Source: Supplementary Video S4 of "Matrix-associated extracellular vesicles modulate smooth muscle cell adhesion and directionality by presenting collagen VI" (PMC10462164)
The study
The authors culture human vascular smooth muscle cells, ask how the surrounding matrix and the actin cytoskeleton affect the release of small extracellular vesicles, and test what those vesicles do to cell adhesion and movement. Such vesicles can form inside multivesicular bodies, endosomes that carry the membrane protein CD63.

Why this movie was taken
It belongs to the live imaging of these endosomes together with actin. Cells were co-transfected with CD63-GFP (green, CD63-positive endosomes) and F-tractin-RFP (red, filamentous actin), plated on fibronectin-coated glass-bottom dishes and filmed by spinning-disk confocal microscopy at 37 °C in a single plane. One merged panel, with no drug treatment mentioned. No clock or scale bar is visible in the frames supplied; the general methods give one image per minute for 20 min, which does not fit the 168 frames, so the interval is unknown. The markers are inferred from the text and the frames, as the file has no descriptive caption.

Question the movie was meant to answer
How do CD63-positive endosomes behave over time in a living cell, and how are they arranged relative to filamentous actin?

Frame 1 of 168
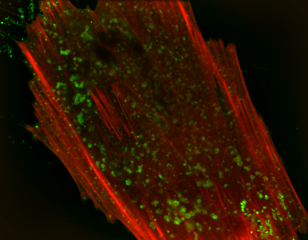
A spread vascular smooth muscle cell is holding itself taut on fibronectin while its cytoplasm carries a large population of CD63-positive late endosomes and lysosomes. F-tractin shows actin bundled into thick stress fibres along both flanks, ending in pointed edge protrusions that are probably anchored at focal adhesions, with a separate set of short parallel bundles under the cell body. In other cells, myosin II tenses such bundles, while endosomes travel mainly on microtubules, unlabelled here, and actin can tether them, propel them or block their way. Multivesicular bodies then either fuse with lysosomes or with the plasma membrane, releasing their small vesicles. The movie asks how these endosomes move and whether actin shapes their paths.

At the start, CD63 marks fine puncta throughout the cell and larger bodies, some ring-like, as expected for a protein in the limiting membrane. The larger ones gather in clusters beside the central bundles and toward one end, so the pool is uneven; the dim area near the other end may be the nucleus. CD63 puncta also lie beyond the cell edge; they could be vesicles left on the matrix or part of a neighbour with little F-tractin. One frame cannot show motion or release.

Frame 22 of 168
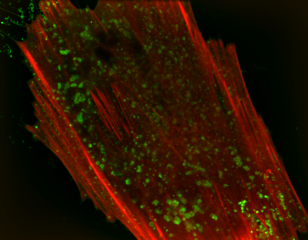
Near one flank, the cell launches a small CD63-positive endosome on an actin comet tail. A faint CD63 punctum already sits among the stress fibres in the first frames. F-tractin appears against it at frame 5, and the punctum then moves off at the head of a lengthening F-tractin tail, inward across the fibres by 15, along the cell's long axis, and hooking back toward the flank by 22. It advances by roughly its own width each frame. CD63 stays at the tip while the strongly labelled tail behind it carries almost none, so the tip signal is not F-tractin leaking into the CD63 channel. Around frames 16 to 19 it is hard to separate from stationary CD63 bodies it passes.

Each stretch of tail loses half its F-tractin within about four to five frames, so filaments probably assemble at the endosome's surface and disassemble behind. A snapped, recoiling bundle would explain this travelling path less well. In other cells, N-WASP has been found at the rear of endosomes driven by actin comets, but only under special stimulation; they normally travel on microtubules [PMC3380866]. The nucleator here is unlabelled.

The stress fibres hardly change. Most large CD63 bodies keep their places, with small rearrangements within clusters, so this propulsion appears to be rare and local.

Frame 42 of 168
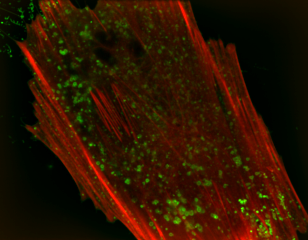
The endosome keeps riding its actin comet through repeated turns, which strengthens the case for self-propelled assembly over a recoiling bundle. From its hook at frame 22, the CD63 punctum doubles back along the cell's long axis with its F-tractin tail, sweeps toward the flank by frame 29, curls round among the peripheral stress fibres at 32, and runs back along them until about 39. It then slows, the tail dims, and by frame 42 it has turned again with only a short, faint tail behind it. Away from other CD63 bodies, the punctum stays exactly at the leading end through these turns, as expected if filaments growing on its surface push it.

Each old stretch vanishes within several frames, so its filaments must turn over far faster than the nearby stress fibres, which stay put. Those bundles may help deflect it, though asymmetric pushing can also bend comet paths. Several other CD63 bodies that the comet passes are left behind, so close contact with the tail is not enough to carry them.

Elsewhere, large CD63 bodies shuffle locally: a bright forked cluster near this flank becomes more compact, and the cluster beside the central bundles rearranges without dispersing. Tethering or crowding probably confines them.

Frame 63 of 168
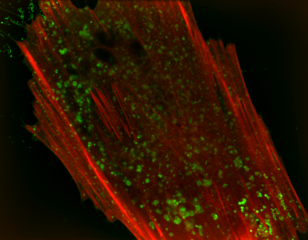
The comet-driven endosome turns and makes its longest run, toward the cell end. F-tractin builds up again behind the CD63 punctum from frame 43, forms a short streak by 45, lengthens along the flank by 49, then follows the punctum obliquely across the peripheral bundles to the tapered corner by 63. The endosome is fastest between frames 45 and 53, moving about one and a half times its own width per frame. It then slows to about half that by 58 to 63, as the tail dims. Filament assembly is probably weakening, or the denser cortex resists the push; loss of focus is less likely, because the CD63 punctum stays visible at the tip.

The run roughly follows the stress fibres, so they may now guide it. It skirts an elongated column of larger CD63 bodies without dragging them along. The actin push therefore acts on one particular small endosome, and does not sweep up those nearby.

Meanwhile most large CD63 bodies only jostle in place; near this flank, one bright elongated profile resolves into two bodies. Two were already distinct here early in the movie before drawing together, so neighbours touching and parting explain this better than fission.

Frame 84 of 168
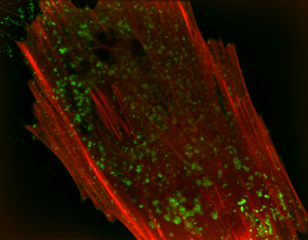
The comet-driven endosome stops near the tapered corner, then restarts in nearly the opposite direction. It slows after frame 63 and stays parked from about 70 to 77; its F-tractin tail has faded by 73, but the CD63 punctum remains. F-tractin then flares beside it at 77 to 78, and the endosome moves back inward, leaving a short tail whose rear end stays at the parking place. By 84 this tail is fading. The push can thus be switched off and on again on one endosome, perhaps as an actin nucleator is lost and recruited again on another side.

Around it the actin framework is almost unchanged and other CD63 bodies stay local. In the cluster between the central bundles and the flank, bodies shift by about their own diameter, gaps open and close, and the group stays together. Short movements on unlabelled microtubules, opposed by tethering or crowding, could explain this.

Small CD63 puncta overlapping the opposite flank's stress fibres creep by less than their own width over twenty frames. The puncta beyond the cell edge are more than ten times stiller, which favours material left on the matrix. The flank puncta are therefore more likely endosomes or plasma membrane patches than vesicles fixed beneath the cell.

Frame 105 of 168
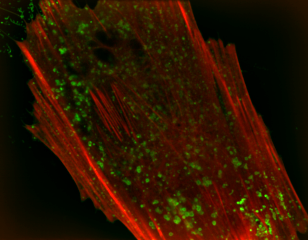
The actin push on the travelling endosome ends, and the endosome settles. Its tail fades between frames 84 and 88; the CD63 punctum creeps a little further inward, stops by about 90, and stays there to 105 with no F-tractin on it. Loss of the tail and of movement at nearly the same time fits propulsion by actin. The net result is delivery from one place near the flank to another, not a run to the plasma membrane that ends in visible release.

Elsewhere the endosomes stay restless but confined. In the cluster between the central bundles and the flank, CD63 bodies again shift by about their own diameter and change neighbours, yet the group keeps the same corridor. This persistence favours tethering or crowding over free diffusion. The bundles may help bound the corridor, but their alignment with it does not prove they do.

At the opposite flank, a thin CD63-bearing process grows from the cell edge by about frame 104, after a brief F-tractin spot at its base near 95 to 98. It is probably a filopodium with CD63 in its plasma membrane. The stress fibres stay put.

The CD63-free area I suggested might be the nucleus contains separate rounded spaces divided by a thin F-tractin-positive strand. Vacuoles or an uneven nuclear underside are also possible, so its identity stays open.

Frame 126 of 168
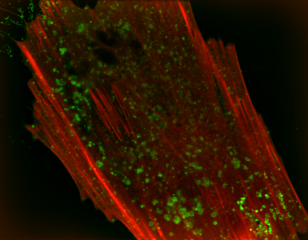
The cell keeps its endosomes in local, restless confinement, now most clearly beside the main flank stress fibre. A small group of CD63 bodies touching that bundle tightens and by frame 126 looks like one rounder body with a smaller neighbour. Close packing or a change in focus could explain this as well as fusion. The group neither crosses the bundle nor travels along it, so the bundle may act as a barrier or tether. Large bodies a little further inward stay within about their own diameter, and the big cluster toward one end reshuffles without dispersing.

The small CD63 puncta overlapping the flank fibres still hold their pattern. With the stress fibres and central bundles stable and no new actin comet, bulk actin remodelling is unlikely to drive the jostling; microtubule motors or active cytoplasmic fluctuations remain likelier.

The CD63-free spaces shift slightly in outline but remain separated by the F-tractin-positive strand, leaving their identity open.

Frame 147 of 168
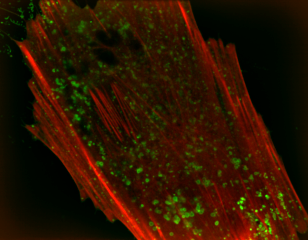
The endosomes continue their confined exchange of places, and the cell's actin framework stays put around them. In the cluster between the flank and central bundles, CD63 bodies shift by about their own diameter: at its upper margin, neighbours draw into short, curved chains, while the group as a whole stays in its corridor. The central bundles beside it hardly change, which again points to microtubule motors or cytoplasmic fluctuations working against tethering or crowding, rather than to bundle remodelling.

Nearer the tapered upper corner, a bright CD63 body beside the flank looks smaller and dimmer by frame 147. It may have separated from a neighbour or tilted out of the focal plane; its dimming alone is not evidence of fusion with the plasma membrane.

Rounded CD63-poor spaces next to the cluster have also become more distinct, apart from the larger pair divided by the F-tractin-positive strand. Several separate spaces fit vacuoles or local changes in cell height better than a single nucleus, but without a DNA or membrane marker this remains a guess.

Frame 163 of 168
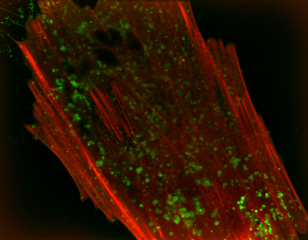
A second actin burst now forms on CD63-positive membrane, this time in the cell interior between the CD63-poor spaces and the far flank. From about frame 157 to 160, F-tractin gathers on a small, elongated group of CD63 puncta that had been sitting there. By 161 to 163 one CD63 punctum becomes compact and bright at the edge of the F-tractin patch and begins to move away from the group, with the actin stretched out behind it. This asymmetry fits the start of a comet like the one near the flank, perhaps pulling a vesicle free from its neighbours, though the displacement is still only about one punctum width and fission cannot be resolved.

In the cluster between the flank and central bundles, CD63 bodies at its margin gather into a curved, hook-like chain by about frame 155 and largely keep that shape to 163. Endosomes touching one another, or lined up along an unlabelled microtubule, could produce it; a tubule cannot be excluded. The body beside the main flank fibre stays there, and the small puncta over the flank fibres keep their overall pattern. Against these slow rearrangements and the unchanged stress fibres, the interior burst is the quickest change.

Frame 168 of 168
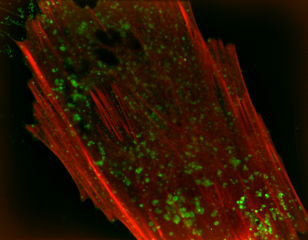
The interior actin burst turns into a short comet that carries a CD63 punctum a little way. Between frames 163 and 168 the bright punctum keeps its place at the leading end and edges further from the group it started in, while F-tractin trails behind it as a short tail that is already dimming at its older end. The movement is slower and shorter than the earlier comet's, only a few punctum widths in all, and the movie stops before its outcome is clear. A CD63-positive endosome at the head of F-tractin for a second time, in another part of the cell, makes chance overlap unlikely.

Beside the main flank fibre, a rounded CD63 body flattens from about frame 165 and by 168 stretches toward the fibre, while its inner side stays in contact with the short chain of CD63 bodies. Endosomes may be docking side by side, or a motor may be pulling the body; fusion or a tubule cannot be told from close contact at this resolution.

The stress fibres, central bundles and hook-like chain hold. Over the movie, most CD63 endosomes jostle locally, while two small ones are moved by actin comets, one far and one briefly.

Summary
A vascular smooth muscle cell stays spread on fibronectin through stable stress fibres, while its CD63-positive endosomes show two kinds of movement. Most jostle within small territories. In frame 1, large CD63 bodies, some ring-like, cluster beside the central bundles and toward one end, among many fine puncta. Through frame 168, clustered bodies shift by about their own diameter and swap neighbours, yet the clusters hold their places. Microtubule motors or cytoplasmic fluctuations acting against tethering or crowding probably explain this, although microtubules are unlabelled.

A few small endosomes are instead pushed by actin. Near one flank, a faint CD63 punctum acquires F-tractin at frame 5 and travels at the head of a comet tail: it turns back by 22, curls at 32, runs to the tapered corner by 63 and parks at about 70 to 77. F-tractin flares on it again at 77 to 78, drives it back inward, and is gone by about 88, when the endosome settles. Tail stretches lose half their F-tractin in about four to five frames, while the stress fibres persist. From about frame 157 a second burst forms on CD63 puncta in the interior, and by 168 it has carried one a short way. No release of vesicles can be identified.

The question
Most CD63 endosomes move little and lie between or beside thick bundles, as frames 1, 42, 105 and 147 show. One group stays beside the main flank fibre from about frame 126 to 168, which fits a barrier or tether without proving either. Dynamic actin has a different relation to them: the comets of frames 5 to 88 and 157 to 168 each have a CD63 punctum at the leading end, and the first endosome moves one to one and a half times its own width per frame at its fastest, more than most bodies shift in twenty frames. It stops when its tail fades, which fits actin-driven transport. Without an actin or Arp2/3 inhibitor this is strong association, not proof. One untreated cell in a single plane, with an unknown interval, cannot give absolute speeds or show that actin controls release.

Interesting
1. One endosome loses its comet, waits, then restarts nearly backwards (frames 70 to 84). Nucleators may leave and return on another side of its membrane. I am confident that CD63 rides the tip, and unsure which nucleator acts. Imaging Arp2/3, N-WASP and WASH with endosome markers, plus CK-666 to inhibit Arp2/3, would test this. In other cells, autophagosome-related LC3 vesicles also move on comets, through the nucleator JMY [PMC6314544], so LC3 is worth including.

2. The CD63-poor rounded spaces grow between frames 1 and 161, the two largest by more than half in area, with an F-tractin strand between them. They could be swelling vacuoles, perhaps a sign of stress, or changes in cell height or the nuclear underside. Confidence in their identity is low; DNA and membrane dyes, a fluid-phase tracer and z-stacks would separate these.

3. CD63 puncta beyond the cell edge are more than ten times stiller than those over the flank fibres, and they lose about a third of their brightness while bodies inside the cell do not. They are probably vesicles or membrane left on fibronectin, bleaching without replacement, though slow loss or a focus change is possible. Confidence is high that they are immobile and low on origin; fixed staining for CD63 with a membrane dye, then electron microscopy of the same site, would help.

